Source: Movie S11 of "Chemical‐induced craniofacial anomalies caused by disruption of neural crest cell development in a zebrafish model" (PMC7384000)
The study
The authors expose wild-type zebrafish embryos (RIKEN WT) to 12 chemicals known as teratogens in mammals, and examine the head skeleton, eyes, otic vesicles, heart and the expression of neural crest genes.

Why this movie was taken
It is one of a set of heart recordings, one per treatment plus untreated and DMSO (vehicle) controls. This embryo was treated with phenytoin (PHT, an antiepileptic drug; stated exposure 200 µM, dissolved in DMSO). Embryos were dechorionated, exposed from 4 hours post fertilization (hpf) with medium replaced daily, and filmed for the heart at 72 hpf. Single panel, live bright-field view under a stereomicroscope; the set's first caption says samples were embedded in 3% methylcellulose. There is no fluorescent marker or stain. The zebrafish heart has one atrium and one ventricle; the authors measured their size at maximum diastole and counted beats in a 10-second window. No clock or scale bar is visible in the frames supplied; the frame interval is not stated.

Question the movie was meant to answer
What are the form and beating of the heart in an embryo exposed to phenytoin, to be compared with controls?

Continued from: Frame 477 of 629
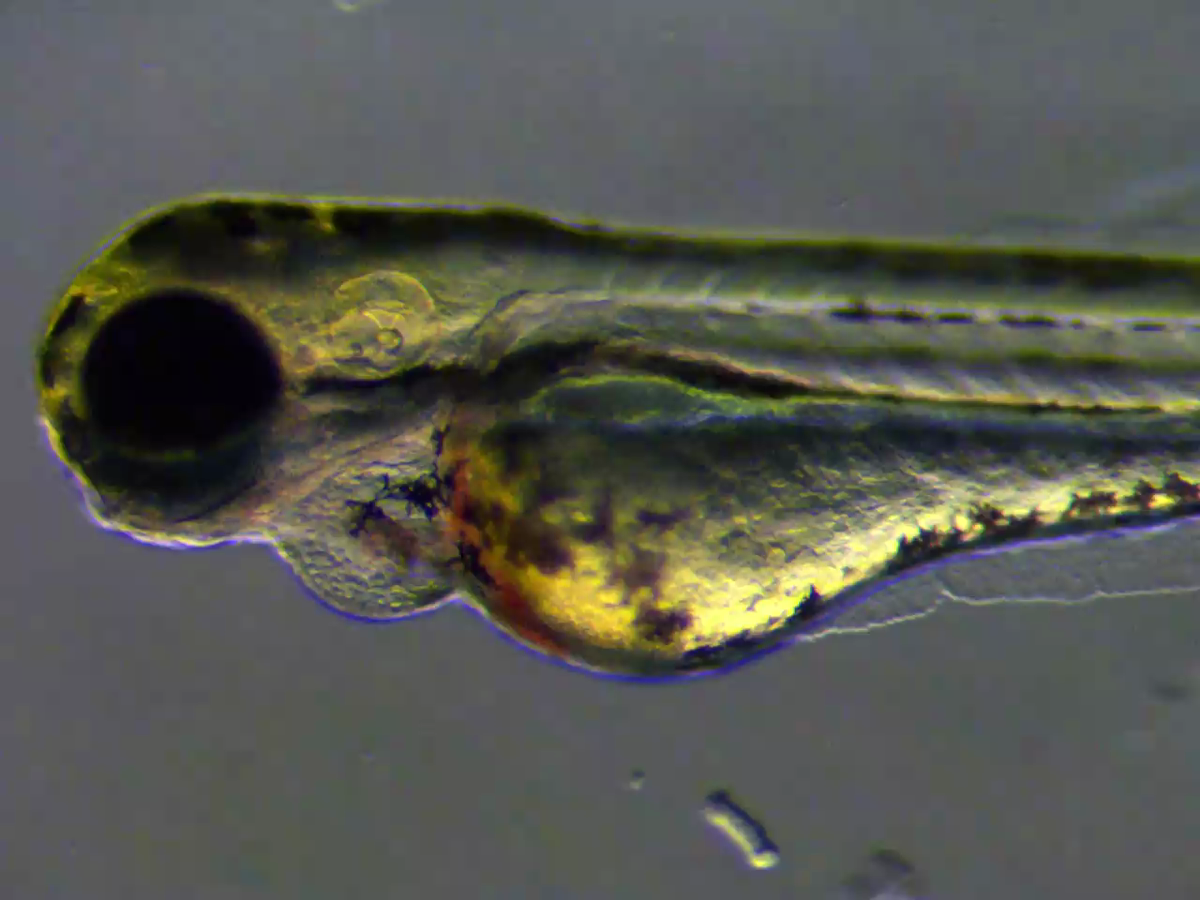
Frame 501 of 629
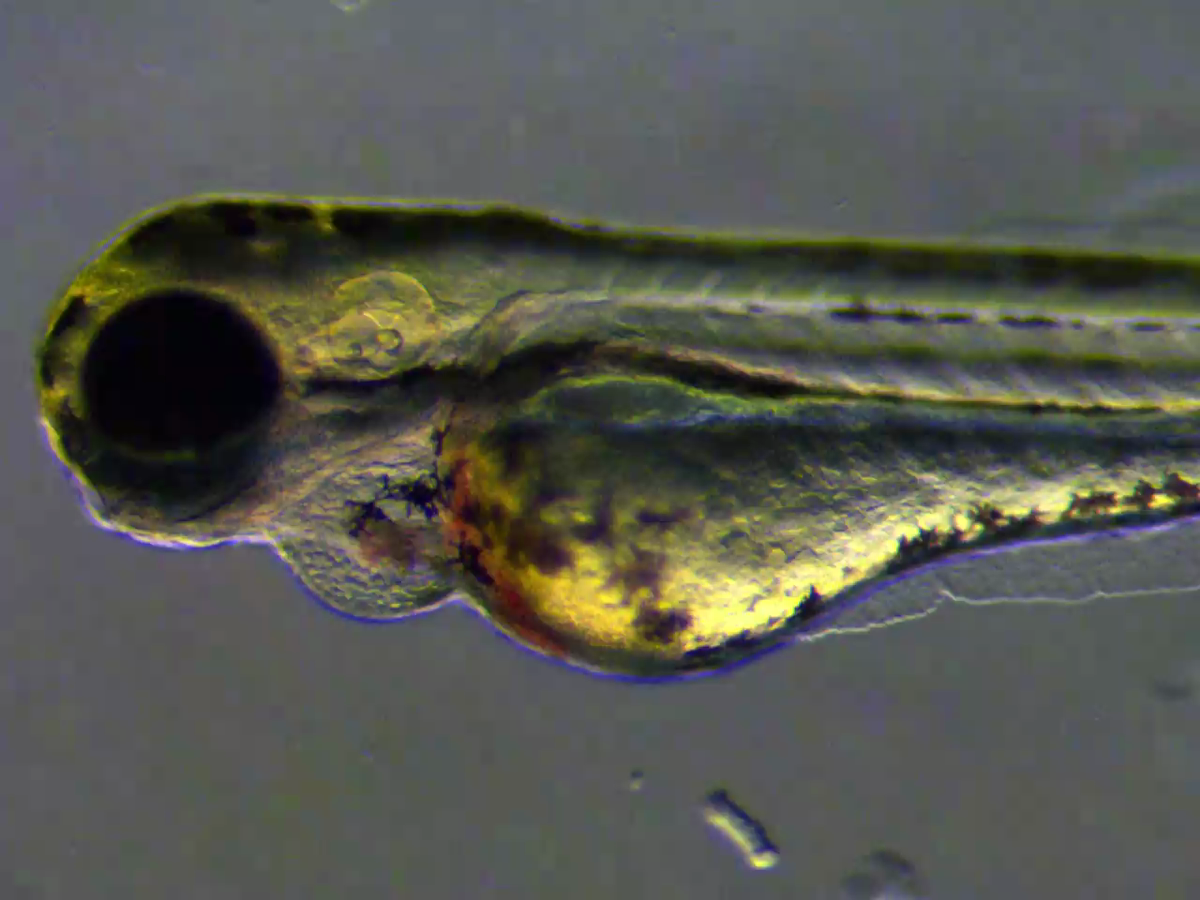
The heart passes blood forward and ends with its front chamber loaded, probably the ventricle late in diastole. At the start the haemoglobin tint forms an oblique band running back toward the yolk. It stays beneath the melanophores through the middle views with modest changes in shape, then gathers into a rounder, compact forward patch. A relaxed ventricle taking blood from the atrium through the atrioventricular canal would produce this shift, although rotation of the heart could contribute.

This filled state is the phase in which ventricular size would be measured, but the wall is too indistinct here to tell whether phenytoin has enlarged or shrunk the chamber. No near-clearing appears because the interval lies within a single diastole and no contraction falls in it. The front chamber fills gradually over these frames, so the long wait between beats is used for loading. Yolk-margin blood and the pericardial bulge are unchanged, so inflow still looks supplied and the suspected oedema stable.

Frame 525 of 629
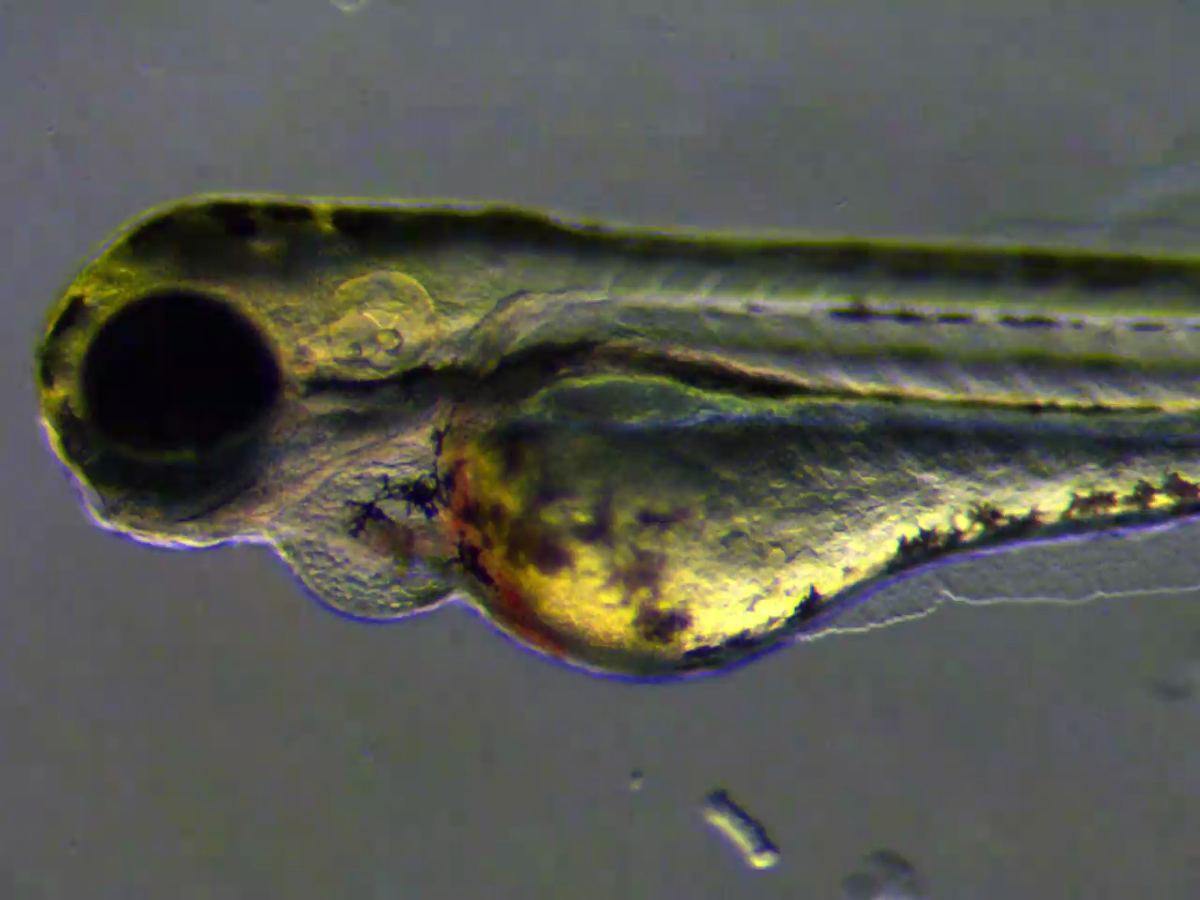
The heart ejects the blood it had loaded at the end of the last interval, then refills from its venous side. Haemoglobin tint first sits as a compact forward patch, probably the filled ventricle, while the part near the yolk pales. Within about eight frames the patch thins to a faint forward streak, then leaves the greyish area read earlier as contracted, blood-poor wall. Tint then builds on the yolk side and ends as an oblique band running back toward the inflow, as expected if venous blood fills a relaxed atrium and begins to load the ventricle, though rotation of the heart could contribute.

The front chamber was fullest about 44 frames after the previous peak, much as that one followed its predecessor, so the rhythm under phenytoin is regular. Each paling of the rear part has been followed by one clearing of the front part, which is what one-to-one atrioventricular conduction gives. The rate in beats per minute still needs the frame interval. The pericardial bulge and yolk-margin blood are unchanged.

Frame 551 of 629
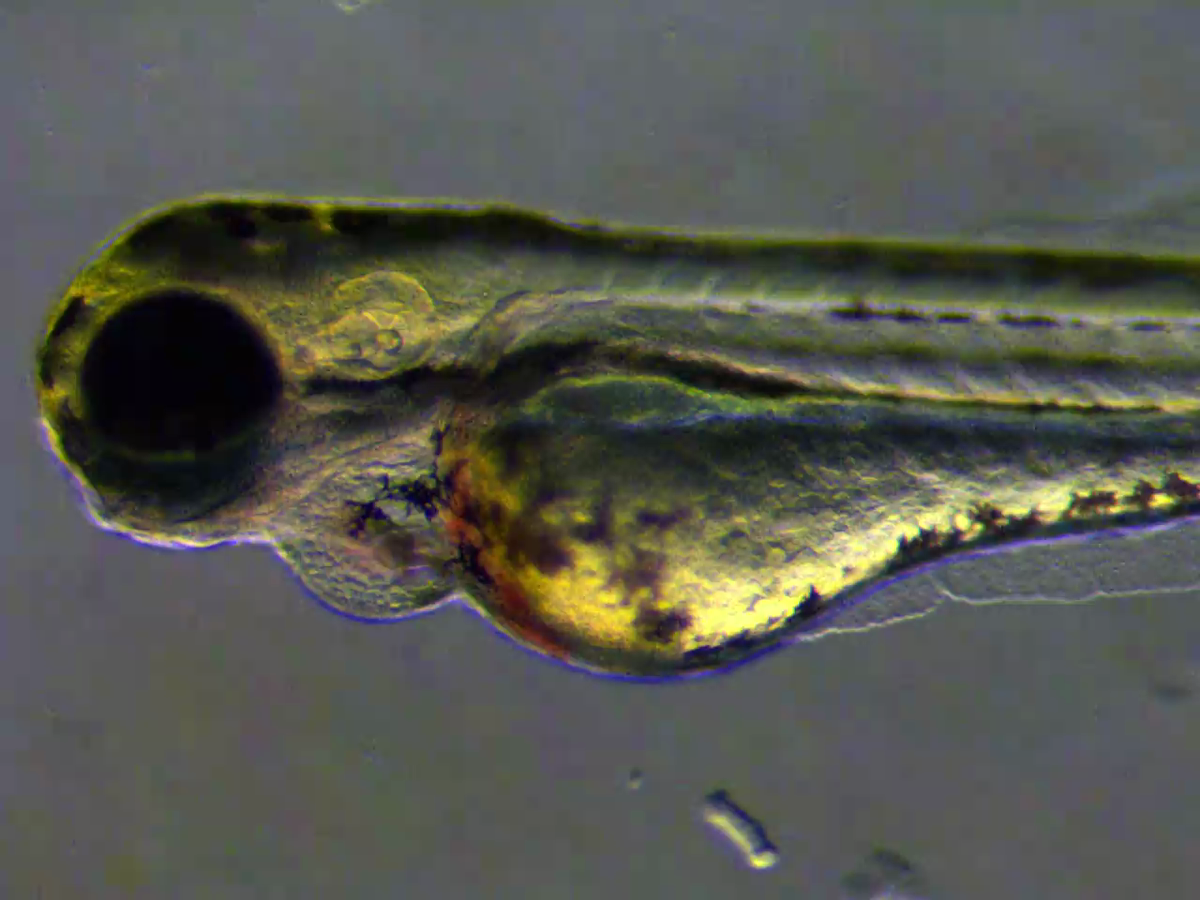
The heart loads its forward chamber and then ejects, ending in the partly emptied state seen in earlier systoles. Haemoglobin tint first runs obliquely back toward the yolk and persists beneath the melanophores through the middle views. It becomes a rounder, compact forward patch, probably the filled ventricle, as the part near the yolk pales. About four frames later only a small, dull remnant is left, surrounded by pale or greyish tissue, as expected if ventricular muscle drives its blood into the outflow tract, though rotation of the heart could hide some of it.

The front chamber peaks about 42 frames after the last peak, so the regular rhythm continues under phenytoin. A faint haemoglobin-tinted spot behind the eye is probably blood in a head vessel, but its small variations are too weak to show pulsatile flow. The yolk-margin blood and pericardial bulge are unchanged.

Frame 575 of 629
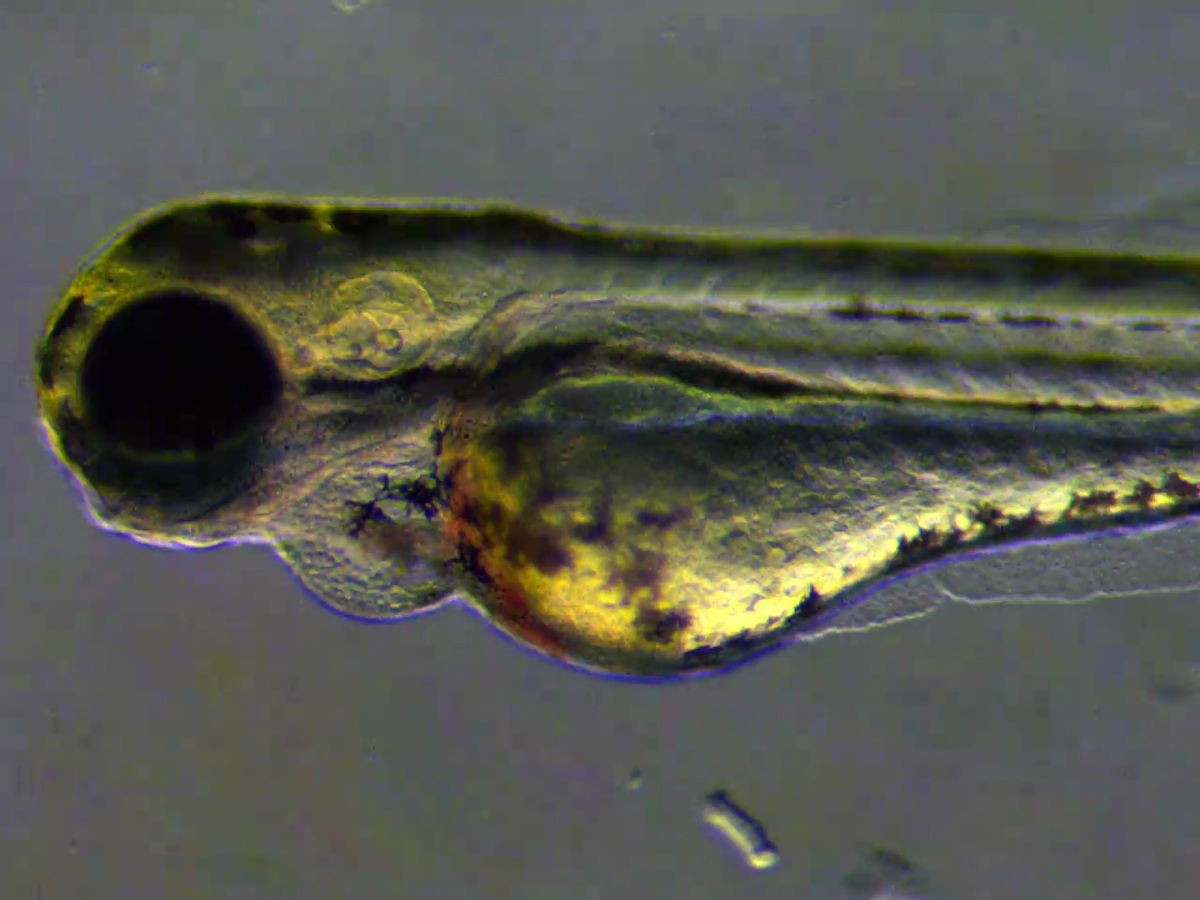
The heart finishes the ejection under way at the end of the last interval, then relaxes and refills. The small remnant of haemoglobin tint beneath the melanophores thins to a faint forward streak within about four frames, and greyish, probably contracted wall still shows in the following view. Blood then reappears toward the yolk, forms an oblique patch, and stays through the remaining views. By the end it lies as a broader, softer patch farther forward, as expected if a filled atrium is loading a relaxed ventricle, although rotation of the heart could contribute.

The emptied views belong to one beat, and contraction with early relaxation takes about ten frames, as in most earlier beats. The rest of the interval is filling without a further contraction. The muscle therefore keeps recovering under phenytoin, with no sign of prolonged systole. The yolk-margin blood and pericardial bulge are unchanged, so venous supply looks maintained and the suspected mild oedema stable.

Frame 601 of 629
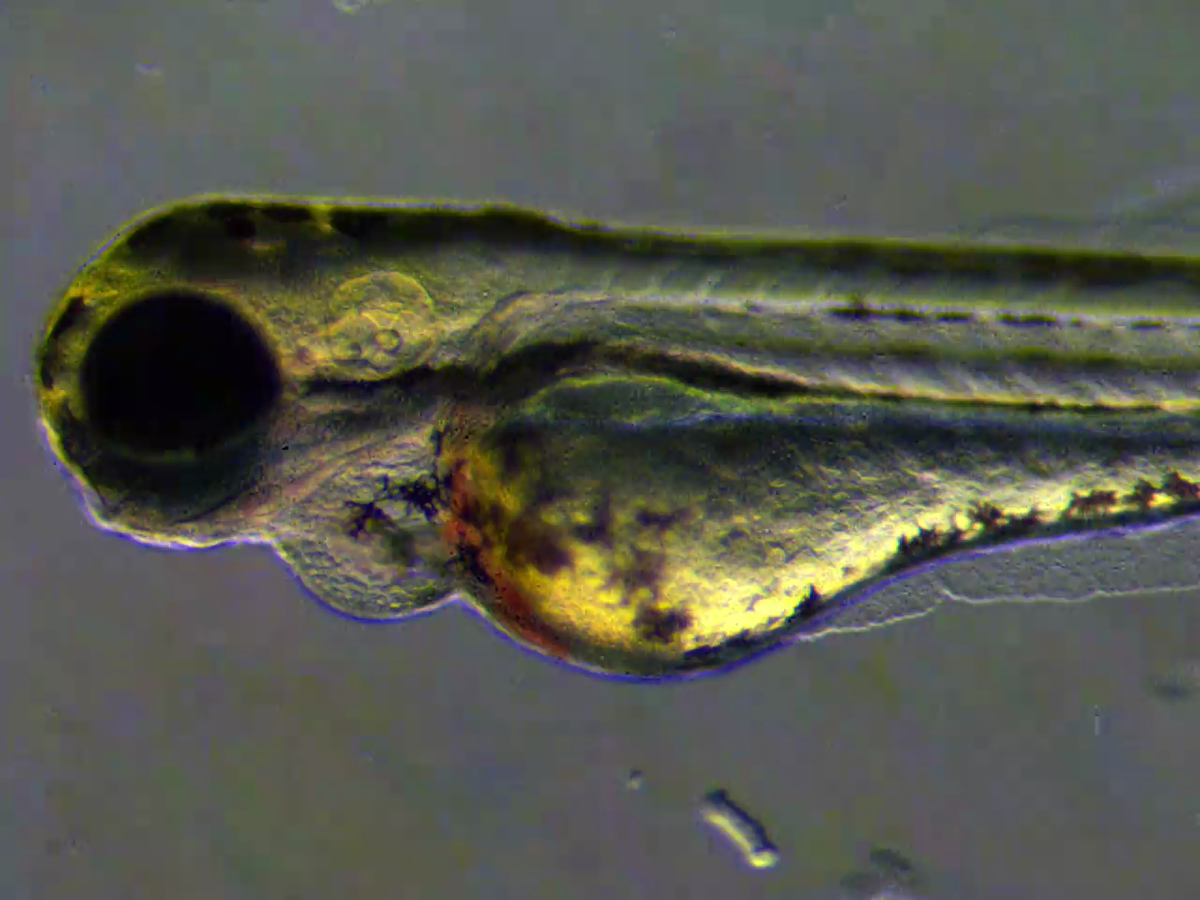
The heart loads its forward chamber and ejects, ending almost free of visible blood. Haemoglobin tint stays beneath the melanophores for the first three views, then gathers into a rounded forward patch, probably the filled ventricle, while the part near the yolk pales. About four frames later only a faint forward streak remains, and it thins while the greyish area behind it, probably blood-poor wall, becomes clearer. Ventricular muscle driving blood toward the gill arches would clear the chamber from back to front in this way, although rotation of the heart could contribute.

The front chamber peaks about 44 frames after the last peak, so the regular rhythm holds under phenytoin. The emptied views here span about nine frames of a single beat, contraction and early relaxation together, which matches most earlier beats and does not suggest prolonged systole. The yolk-margin blood and pericardial bulge are unchanged.

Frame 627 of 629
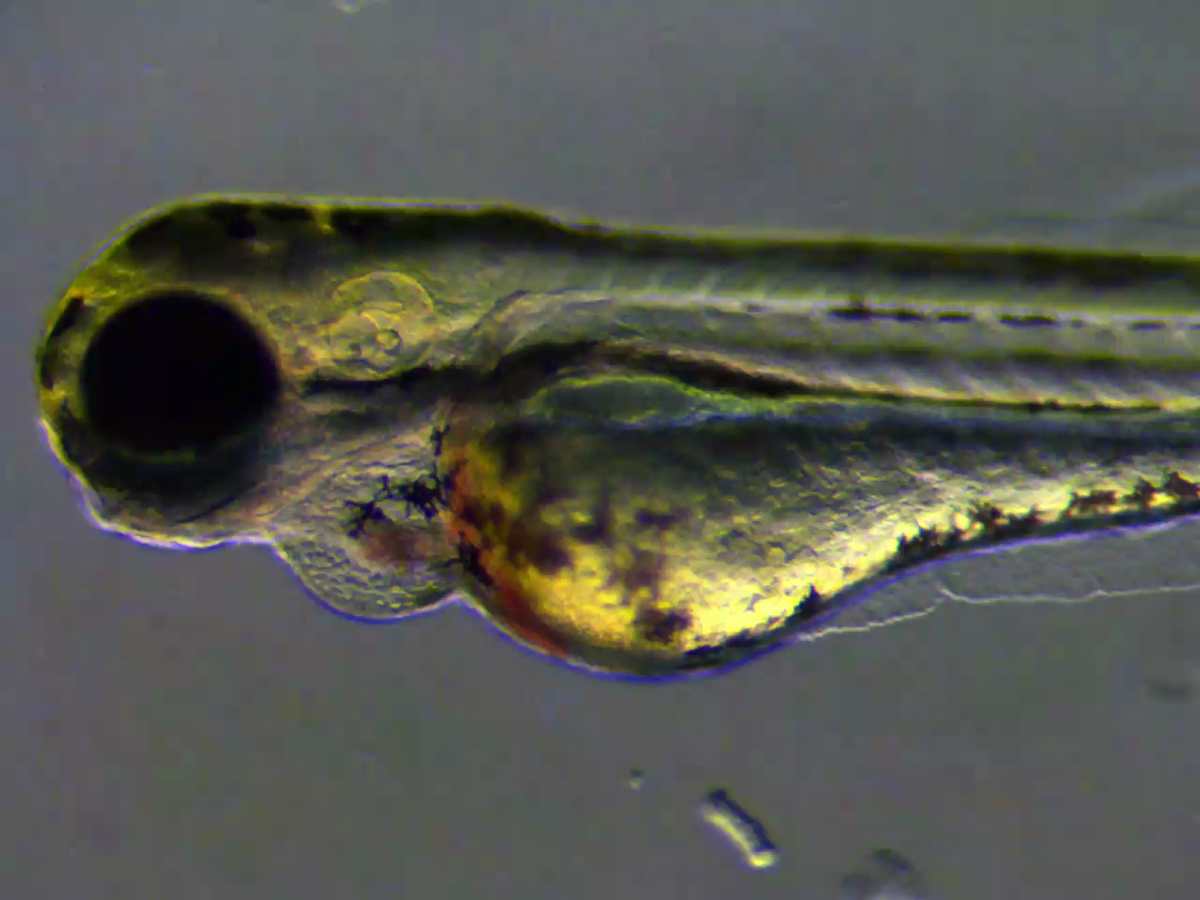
The heart relaxes and refills after the last ejection, and the movie ends with blood back in its chambers. The nearly cleared, greyish area beneath the melanophores regains a dull haemoglobin tint within about four frames and is clearly filled by about nine. It stays filled in every later view, and at the end a denser patch reaches from the forward part back toward the yolk. This fits venous blood passing through a relaxed atrium and loading the ventricle, although chamber boundaries remain unresolved and rotation could change the patch's shape.

Across the movie the heart ejects 14 times, about every 44 frames, with only about two frames of scatter, so 200 µM phenytoin has not stopped pacemaking, contraction or relaxation in this embryo. The beat is slow, however. The same study's untreated and DMSO control hearts beat about every 19 and 21 frames, so if all were filmed at one frame rate this heart runs at less than half the control rate. The extra time lies mainly in the filled phase between contractions. Chamber size cannot be judged without clearer walls. The pericardial bulge and yolk-margin blood are unchanged, so any oedema is stable and probably predates the recording.

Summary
In a normal 72 hpf heart, pacemaker cells at the venous inflow start each beat. Excitation crosses the atrium, slows at the atrioventricular canal, then activates the ventricle, while valves keep blood moving forward. Here, haemoglobin in red cells is the main tracer, because the chamber walls are indistinct. No time scale is given, so times are frame numbers. The heart ejected 14 times, about every 44 frames (scatter about two frames), for example around frames 201, 245, 421, 507 and 593. Each cycle ran in the same order. Blood returned on the yolk side, probably in the atrium, then gathered gradually in a compact forward patch, probably the ventricle. The rear part then paled, and within about two to four frames the front patch began to shrink to a thin forward streak. The heart looked emptied for about ten frames in most beats and filled or filling for the rest. Rotation of the heart could contribute. Blood at the anterior yolk margin and the pericardial bulge stayed constant, so inflow supply persisted and no oedema visibly accumulated.

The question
The movie answers most of the question on beating and little on form. The phenytoin-exposed heart beats regularly, empties strongly and refills, but slowly: the same study's untreated and DMSO embryos beat about every 19 and 21 frames. If the movies share a frame rate, this heart runs at about 0.42 to 0.48 of the control rate. Absolute rates need the frame interval; at 30 frames per second they would be about 41 beats per minute here against 97 and 86, and at 60 about 82 against 193 and 172. Zebrafish hearts are reported to beat at 120 to 180 per minute (PMC8533103). The slowing lies mainly in the filled phase. Each visible rear emptying was followed by one front emptying, so gross loss of coordination is unlikely. Form is poorly resolved: melanophores and indistinct walls prevent measurement of either chamber or judgement of looping. The pericardium bulges more than in the controls, with a side-view bulge area about twice that of the DMSO embryo and nearly four times that of the untreated one, relative to eye size. One embryo per group cannot prove a drug effect.

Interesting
First, the slow beat could come from a slowed pacemaker or from conduction block. Its period is about twice that of the DMSO heart, the pattern that 2:1 block would give; zebrafish *breakdance* mutants, with a defective ERG potassium channel, typically beat this way (PMC3925185). No second rear emptying or front-filling step appears midway through the averaged cycle, which favours a slow pacemaker, and sinus arrest has been reported in phenytoin toxicity in a patient (PMC4198018). Confidence is high for the slow ventricle, low to moderate for the cause; imaging calcium in both chambers would decide.

Second, the pericardium bulges steadily while the heart empties strongly. A low beat rate could reduce output and favour fluid retention, or both could come from altered development. Elsewhere, pericardial oedema was recorded in only 1 of 20 larvae in each of two experiments at 250 µM phenytoin at 120 hpf (PMC8657848), so this embryo may not be typical. Confidence is moderate for the oedema, low for its cause; compare many DMSO siblings, from earlier stages and after drug washout.

Third, blood lines the anterior yolk margin in every phase and runs on toward its lower side, whereas in both controls the strip is short and stays high beside the heart. The venous path over the yolk may be congested or delayed in its remodelling. Confidence is high for the persistence, low for the cause; track red cells at high speed in a *gata1* reporter line, with controls.

